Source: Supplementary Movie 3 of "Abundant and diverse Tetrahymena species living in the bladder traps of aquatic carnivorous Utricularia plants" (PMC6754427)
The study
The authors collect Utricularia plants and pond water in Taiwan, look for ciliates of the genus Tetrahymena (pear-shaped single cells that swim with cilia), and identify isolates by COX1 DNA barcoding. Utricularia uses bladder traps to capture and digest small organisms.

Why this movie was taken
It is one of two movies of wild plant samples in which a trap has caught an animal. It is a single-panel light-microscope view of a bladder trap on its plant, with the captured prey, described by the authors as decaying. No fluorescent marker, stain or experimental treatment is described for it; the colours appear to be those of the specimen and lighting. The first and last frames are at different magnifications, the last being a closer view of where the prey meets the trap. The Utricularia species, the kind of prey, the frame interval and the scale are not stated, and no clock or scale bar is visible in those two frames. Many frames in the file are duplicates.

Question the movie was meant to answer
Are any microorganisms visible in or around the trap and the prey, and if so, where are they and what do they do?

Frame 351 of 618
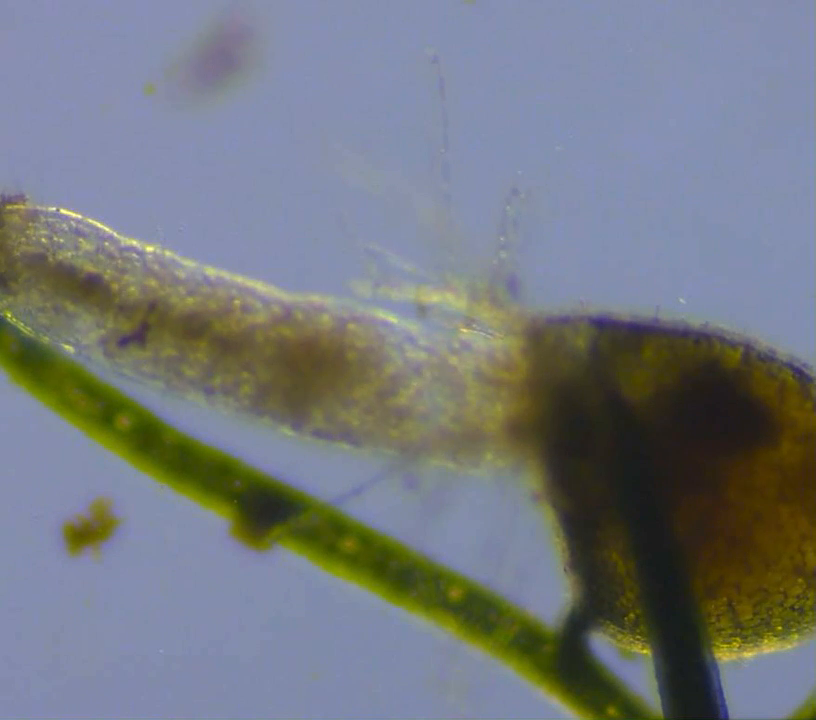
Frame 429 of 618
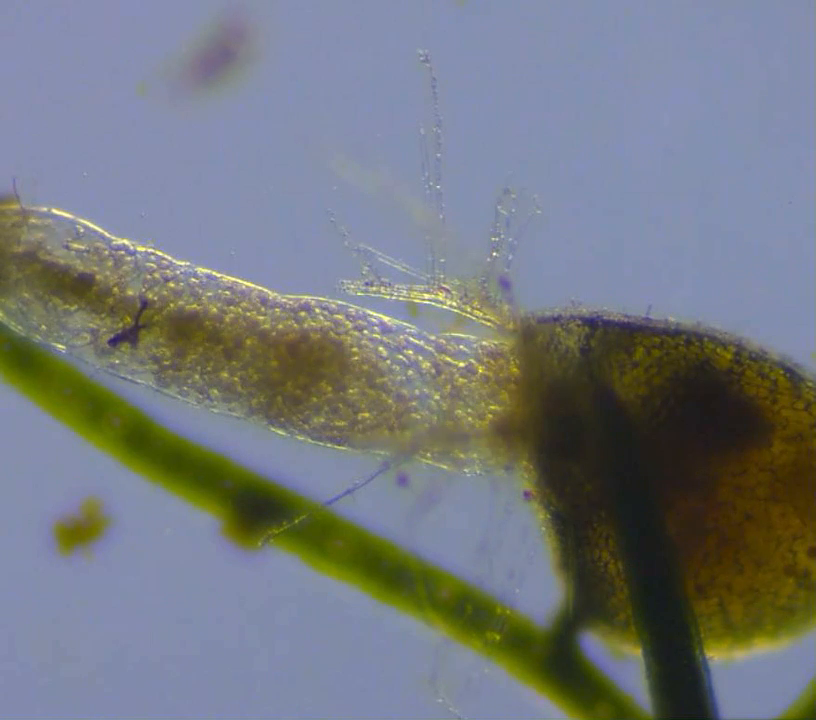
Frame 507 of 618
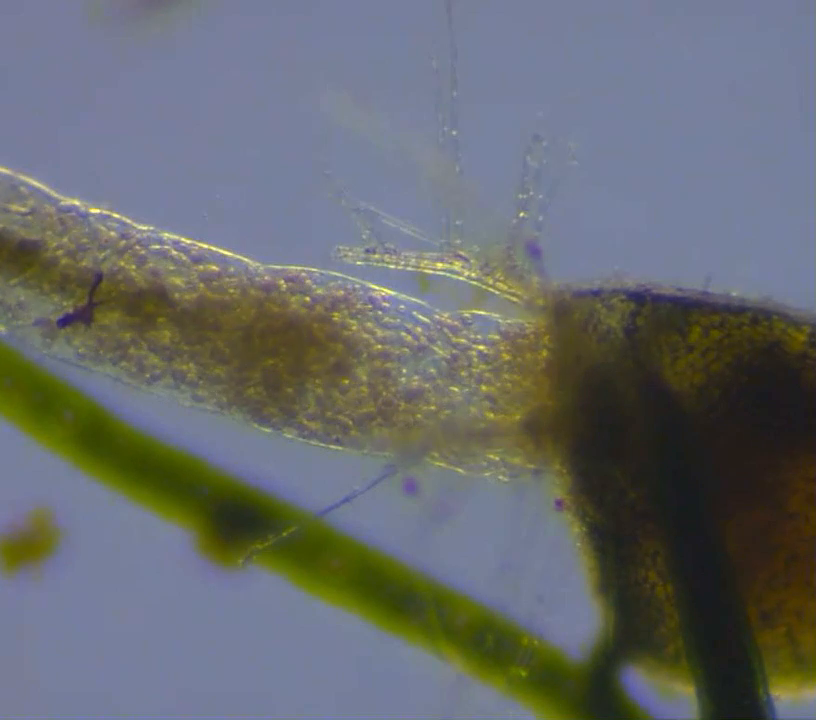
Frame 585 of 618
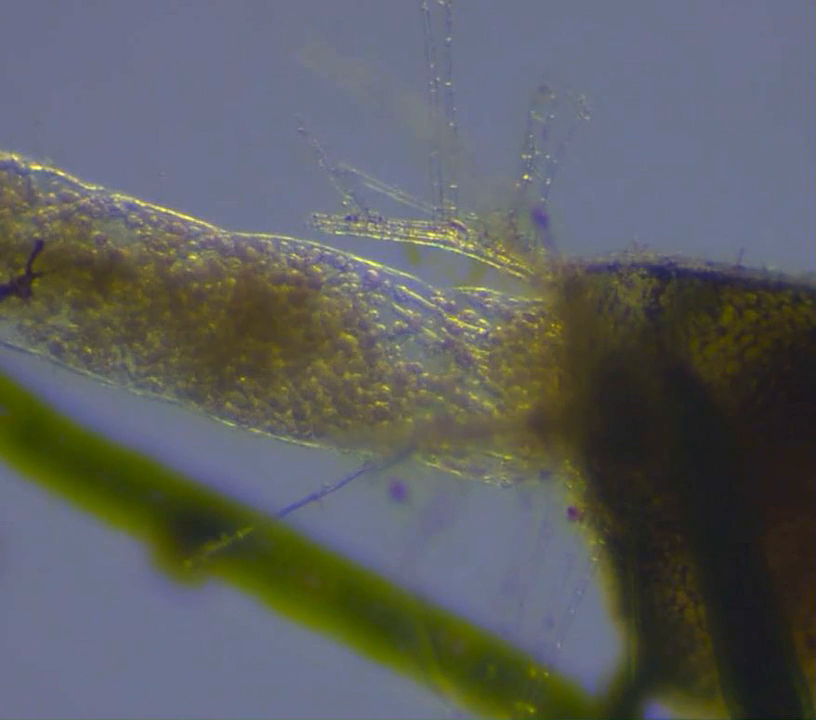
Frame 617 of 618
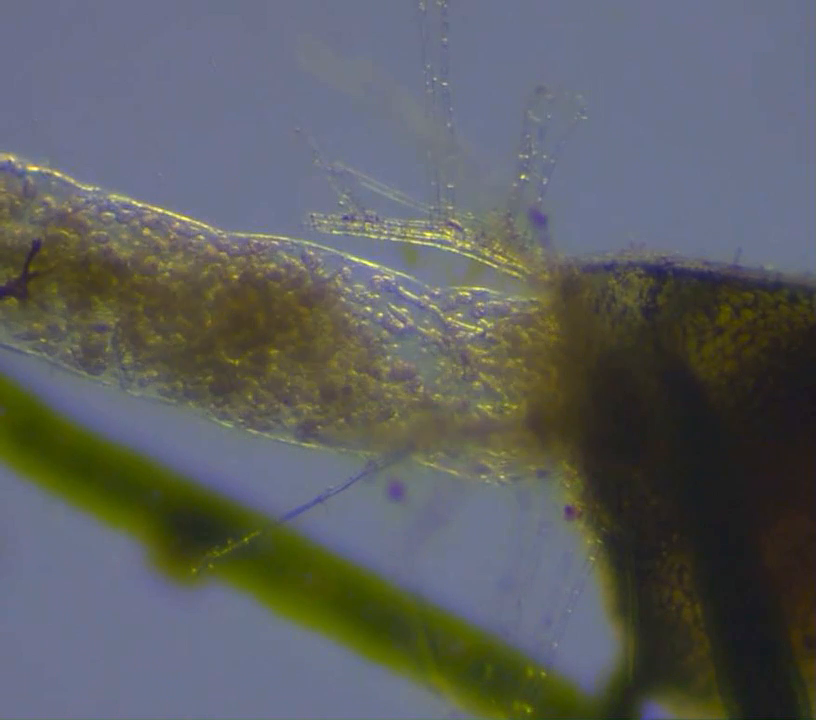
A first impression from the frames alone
A dense crowd of similar-sized moving bodies fills a still carcass and stays inside it. Seen: once focus settles, rounded bodies of one dominant apparent size lie packed against the inside of the cuticle. Their arrangement keeps changing while the cuticle, forked mark, antennae and stem hold still, and none is seen spilling into the water. Inference: one motile population, plausibly Tetrahymena-like ciliates, has probably multiplied inside the corpse, since a mixed pond community would be expected to show several body sizes. The intact cuticle may act as a private culture vessel held at the trap door, concentrating food for the ciliates and perhaps delaying or rerouting nutrients to the plant. The background asks about microbes but does not explain their confinement or apparent uniformity.

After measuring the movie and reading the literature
Moving cells fill a trapped dead larva
In one larva stuck in a bladderwort trap, the see-through body is packed with small rounded bodies that keep rearranging and were not seen getting out; the authors already present them as Tetrahymena-like ciliates, and whether they are one uniform, sealed-in population cannot be tested in this movie.

Bladderworts sometimes catch animals too large to swallow. Here one legless larva is held at the trap mouth by its rear, head outside. Three things in the first reader's account cannot be tested in this movie: that the bodies are all of one size, that they form one multiplying population, and that they are sealed in. What can be tested is whether the contents move, and they do.

The carcass was cut into 34 small squares, each aligned on itself, and compared with 58 squares of stem, trap, antennae and debris. Sixteen unique frames later, 33 of 34 carcass squares had changed more than the most changed still square. Change is strong from behind the forked mark to the trap and much weaker in the front third, where still tissue may remain. Head and forked mark shift by about one pixel, and removing local shifts does not remove the change inside, so squirming by the larva is unlikely. The pattern is present at all three magnifications, and known Tetrahymena in Movie 4 lose their pattern in a similar way. A test meant to show that each body moves on its own failed its control, so swimming of single bodies is inferred.

No escape was seen: activity falls close to background within about 16 pixels outside the upper skin, and no body-sized swimmer was recognised in the water in about 60 frames. But the trap end is hidden, and the last segment could not be used.

Size failed outright. The detector gave the same value for still plant cells, and it could not tell a made-up single-size crowd from a mixed one. Even true uniformity would not prove one species, because several Tetrahymena share one bladderwort species.

The only other trapped-prey movie speaks against generality: moving bodies form a patch beside the prey, whose centre is still. A packed carcass is one case.

The source paper already presents this movie as Tetrahymena-like ciliates associating with decaying prey and suggests feeding; none of its five main figures shows a carcass. What it leaves unsaid is that the ciliates are inside the body. Dense ciliates in traps and ciliates inside insect larvae and slugs are known. The culture-vessel idea, with food diverted from the plant, is neither tested nor excluded. Barcoding single cells and following carcasses over days would decide it. This is a real but expected sight: scavenging ciliates in a corpse.

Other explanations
1) Fat-body cells or lipid globules moved by fluid or by residual movement of a living larva: about 0.1. For: such globules look round and refractive, and independent swimming was not proved. Against: local alignment does not remove the change (0.68 to 0.66) and the head shifts only about 1 px. Still globules may well be mixed in, especially in front.
2) A mixed community or another ciliate or flagellate: about 0.35. For: size classes cannot be resolved; several Tetrahymena species occur in one Utricularia species, e.g. BT-1, 2 and 4 in U. gibba; endoparasitic Chilodonella-type ciliates occur in mosquito larvae. Against: authors' caption.
3) Infection before capture rather than scavenging: about 0.1; known for ciliates in mosquito larvae and slugs; one snapshot cannot tell.
4) Zoom, focus, drift or duplicated frames: under 0.02; still tiles in the same frames stay correlated.
5) No true confinement, passage through the hidden trap end or small breaks: about 0.5, untested.
Rivals 3 and 5 are compatible with the best explanation, so figures do not sum to one.

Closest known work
Nearest: PMC6754427 (source, opened): same movie and same main reading, ciliates on decaying trapped prey. Left as new: only that in this one carcass they fill the inside of the body and none was seen outside.
PMC6297986 (opened, passages): U. reflexa traps hold up to about 50,000 ciliates per ml, tens to hundreds per trap, a monoculture of T. utriculariae; dense ciliates in a trap, but in trap fluid as bacterivores, not in a carcass.
PMC8467718 (opened, passages): T. rostrata kills slugs and invades several organs; same genus in an invertebrate body, living host, no plant.
PMC7204370 (opened, passages): Chilodonella-type ciliates within mosquito larvae, and earlier Lambornella reports; ciliates inside insect larvae, without a trap.
PMC10480068 and PMC7191205 (not opened, abstracts): facultatively parasitic Tetrahymena; bacteria in copepod carcasses. No search hit described ciliates filling a carcass at a Utricularia door, but searches covered only titles and abstracts of open papers.

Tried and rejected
Body-size distribution: detector floor, fails plant-cell and synthetic controls. Multi-scale energy: does not separate synthetic mixtures. Block-matching displacement: still stem region scores the same (0.255 vs 0.274). Optical-flow speed: larger in still stem than in carcass. Escape test in frames 581-617: water mask leaks into the carcass. The moving thread below the carcass seen in the activity map keeps its pattern (0.98), so it is slight displacement, not a stream of cells. Micrometre sizes, cell number and density: not claimed, no scale for this movie.

